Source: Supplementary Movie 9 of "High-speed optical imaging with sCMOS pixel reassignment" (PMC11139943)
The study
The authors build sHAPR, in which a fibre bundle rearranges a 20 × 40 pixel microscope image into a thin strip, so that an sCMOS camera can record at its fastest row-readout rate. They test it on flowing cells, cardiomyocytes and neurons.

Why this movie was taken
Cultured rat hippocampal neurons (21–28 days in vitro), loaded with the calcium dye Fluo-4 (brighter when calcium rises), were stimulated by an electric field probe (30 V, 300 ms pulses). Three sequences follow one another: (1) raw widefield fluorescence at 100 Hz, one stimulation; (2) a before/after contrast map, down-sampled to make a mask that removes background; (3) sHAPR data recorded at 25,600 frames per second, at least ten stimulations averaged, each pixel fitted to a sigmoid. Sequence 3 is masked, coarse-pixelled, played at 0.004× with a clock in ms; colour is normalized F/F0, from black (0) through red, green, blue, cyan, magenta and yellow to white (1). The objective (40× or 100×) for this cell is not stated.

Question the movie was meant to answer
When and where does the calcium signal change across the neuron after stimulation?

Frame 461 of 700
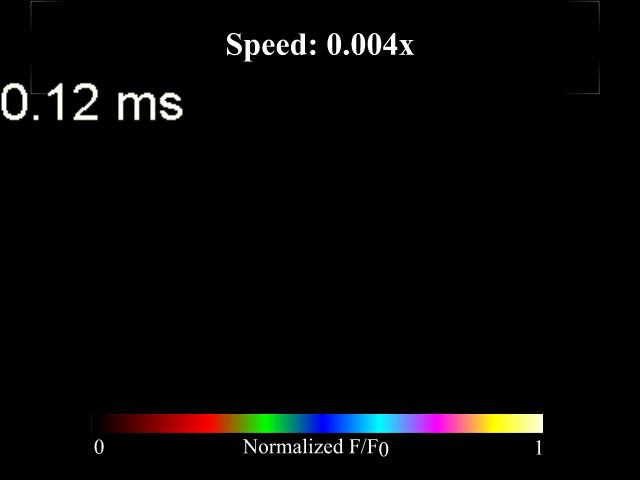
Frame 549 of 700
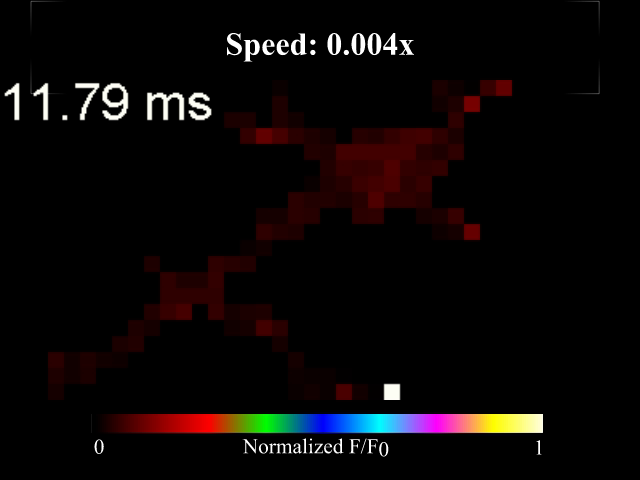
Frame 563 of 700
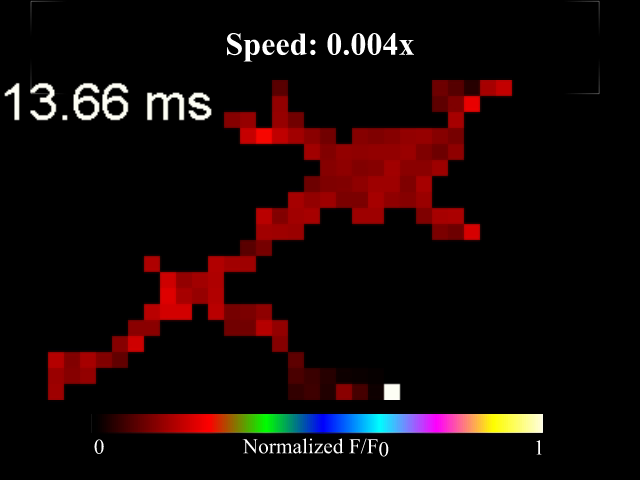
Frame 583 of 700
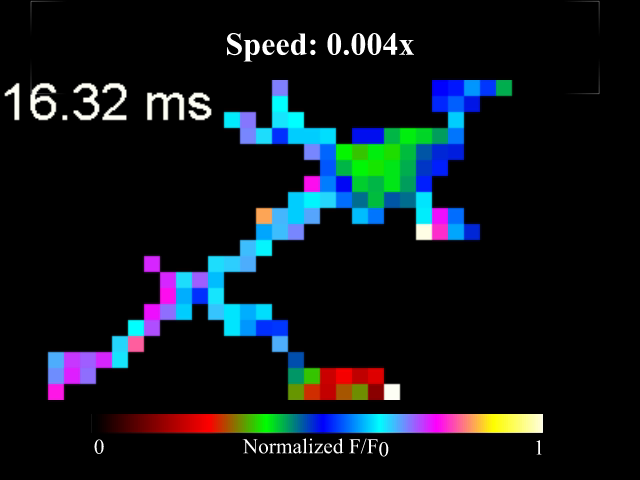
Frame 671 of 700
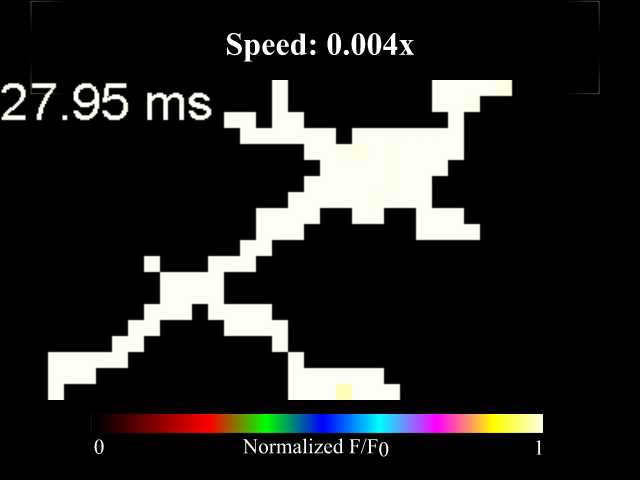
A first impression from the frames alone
Fast and slow compartments cross near one moment, suggesting a shared calcium onset hidden by the fit. Seen: the soma is ahead at 10.5 to 11.8 ms, soma and neurites are close together at about 0.15 to 0.2 near 13.7 ms, and the soma is behind from 15.8 ms on. Symmetric curves sharing a midpoint would cross at half-rise, but these cross low on the rise. Inference: this is what would result if calcium began entering everywhere at nearly the same time, around 12 to 14 ms on this clock, with a quick rise in thin parts and a slow saturating rise in the soma. Forcing a symmetric sigmoid onto a slow saturating rise gives a false early foot and a late finish. The apparent order 'soma first, then neurites, then soma last' could then be one synchronous onset with different filling speeds.

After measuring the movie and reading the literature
Neuron's calcium delay may mostly reflect rise speed
In one stimulated neuron the cell body seems first to lead and then to lag its branches; the displayed curves are better matched by a nearly shared start with slower filling of the cell body than by a plain delay, but the unfitted recording that could prove this for that cell is not available.

After an electric pulse, calcium enters a neuron through its membrane. The paper maps when each pixel reaches half of its rise and reads Neuron 2 as a signal moving from outer dendrites to the centre of the cell body. The first reader noticed the cell body ahead, then level, then behind.

What could not be tested comes first. Neuron 2's unfitted recording is not available, so its start times can only be inferred from fitted curves. The simplest model, one start with exponential rises of different speed, matches the midpoint-slope relation in 1 of 3 fitted cells.

The pattern itself is real in the display. Pixels are near-perfect logistic curves. In Neuron 2, soma and track cross at 13.3 ms and 10% of the rise; across the main cell, timing agrees best at 15% (spread 0.36 ms, against 0.76 at half-rise), tighter than with shuffled slopes. Late pixels are slow pixels (r=0.87). A neighbouring cell is plainly later, so a true late start can be detected.

Simulating the paper's fit, a shared exponential start predicts a midpoint shift of 1.67 times the width; Neuron 2 gives 1.56 (1.39-1.71). Working back, soma and track start 0.25 ms apart (0.06-0.42), against 1.22 ms at half-rise. Exact synchrony is therefore not supported, but most of the displayed lag disappears. The track's rise constant, about 2.3 ms, resembles 2.14 ms published for dendrites.

Whether the early foot is false can be checked only in Neuron 1. One pixel's raw points in Fig. 4b break upward at about 21 ms, when the sigmoid is already near a quarter (by eye). In Movie 7's unfitted average the distal process is silent while its fit has reached 13-18% (clocks aligned by inference). Region starts agree within 0.3 ms by threshold but within 0.64 ms by extrapolation, with the soma last. In that cell the false foot lies in the process, so carrying it to Neuron 2's soma is an inference.

Other results go against a general claim. The midpoint-slope relation is 0.78 in Neuron 1 and 1.27 in Neuron 3. The correction misplaces Neuron 1's distal start by roughly a millisecond. Neuron 3's centre still lags its edge by 0.55 of 0.86 ms, so real inward spread remains possible there.

Slower filling of the soma under field stimulation is known at coarser time resolution. What is left as new is a narrow caution: one published arrival map may be mostly a rise-speed map. Why the soma is slower was not tested. Refitting the averaged raw traces with a start time and a rise constant would settle it.

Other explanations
1. Real dendrite-to-soma propagation, as the paper reads it: about 0.25. A pure delay with equal slopes predicts separation at all levels and no midpoint-slope lock, unlike Neuron 2's soma. But delay combined with slower rise is possible, and up to about 0.4 ms of delay fits even the exponential model. Neuron 3 favours a residual real lag.
2. Soma truly starts several ms earlier: about 0.07. It needs real signal at about 10 ms. In Neuron 1's unfitted extrapolated starts the soma is last, not first (soma 20.75, proximal 20.48, mid 20.21, distal 20.11 ms). Not testable in Neuron 2.
3. Fit noise or covariance: about 0.03. Simulated correlation is near 0, for assumed noise and one curve.
4. Membrane-to-centre or nuclear diffusion: compatible as a cause of the slow core (s 1.91 v soma median 1.56); core and soma back-calculated starts are equal at 13.96 ms. Untested. Neurite light mixing may explain intermediate edges but not the slow core.
5. Display or codec artefact as the source of the crossing: unlikely, logistic residuals 0.004-0.005.

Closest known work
Nearest opened: PMC9795003 (passages), cultured rat hippocampal pyramidal neurons, Fura-2, field-stimulation trains. Same: dendrites first and faster, then sub-membrane, centre, nucleus; delays differ at 25, 50 and 75% of amplitude. Differs: 30 Hz, 0.1-1 s scale, initial phase unresolved.
PMC2034355 (passages): spines v dendrites after one spike, exponential rise constants 1.22 and 2.14 ms; modelled inner dendrite shells slightly delayed. Same principle, other compartments and dye. My track s of 1.06 corresponds to about 2.3 ms.
PMC7380941 (passages): 20 kHz axonal calcium; sigmoid slopes used because traces were too noisy for exponentials; no study of onset bias seen.
PMC11139943 (opened): source.
PMC2386824 and PMC4107854: search openings only (asymmetric sigmoids in qPCR; surface-to-volume effects in dendrite models).
Left as new: a re-reading of one published map, showing that fitted midpoint and slope are locked in Neuron 2.

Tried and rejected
Automatic masks for Movies 8 and 10 failed because the last frame is black, fixed in a check. Widefield 100 Hz: soma and track both jump at frame 103, too slow to test order. Distance along the track v back-calculated start: r=-0.02, while midpoint gives r=-0.30. A universal exponential correction was rejected: slope fails in Neurons 1 and 3 and Neuron 1's distal start is misplaced by roughly 0.8-1.7 ms. The '0.3 ms' threshold agreement in Movie 7 (20.47, 20.47, 20.47, 20.74 ms) is not the only estimate: extrapolated starts span 0.64 ms with soma last, and baseline noise differs between regions, which biases thresholds. Median per-pixel onsets were 21.28, 21.01, 21.28, 21.28 ms. Movie 7's colours are clipped at both ends, so a weak early foot could be hidden. Sigmoid-bias and isochronal-map searches gave no direct precedent.

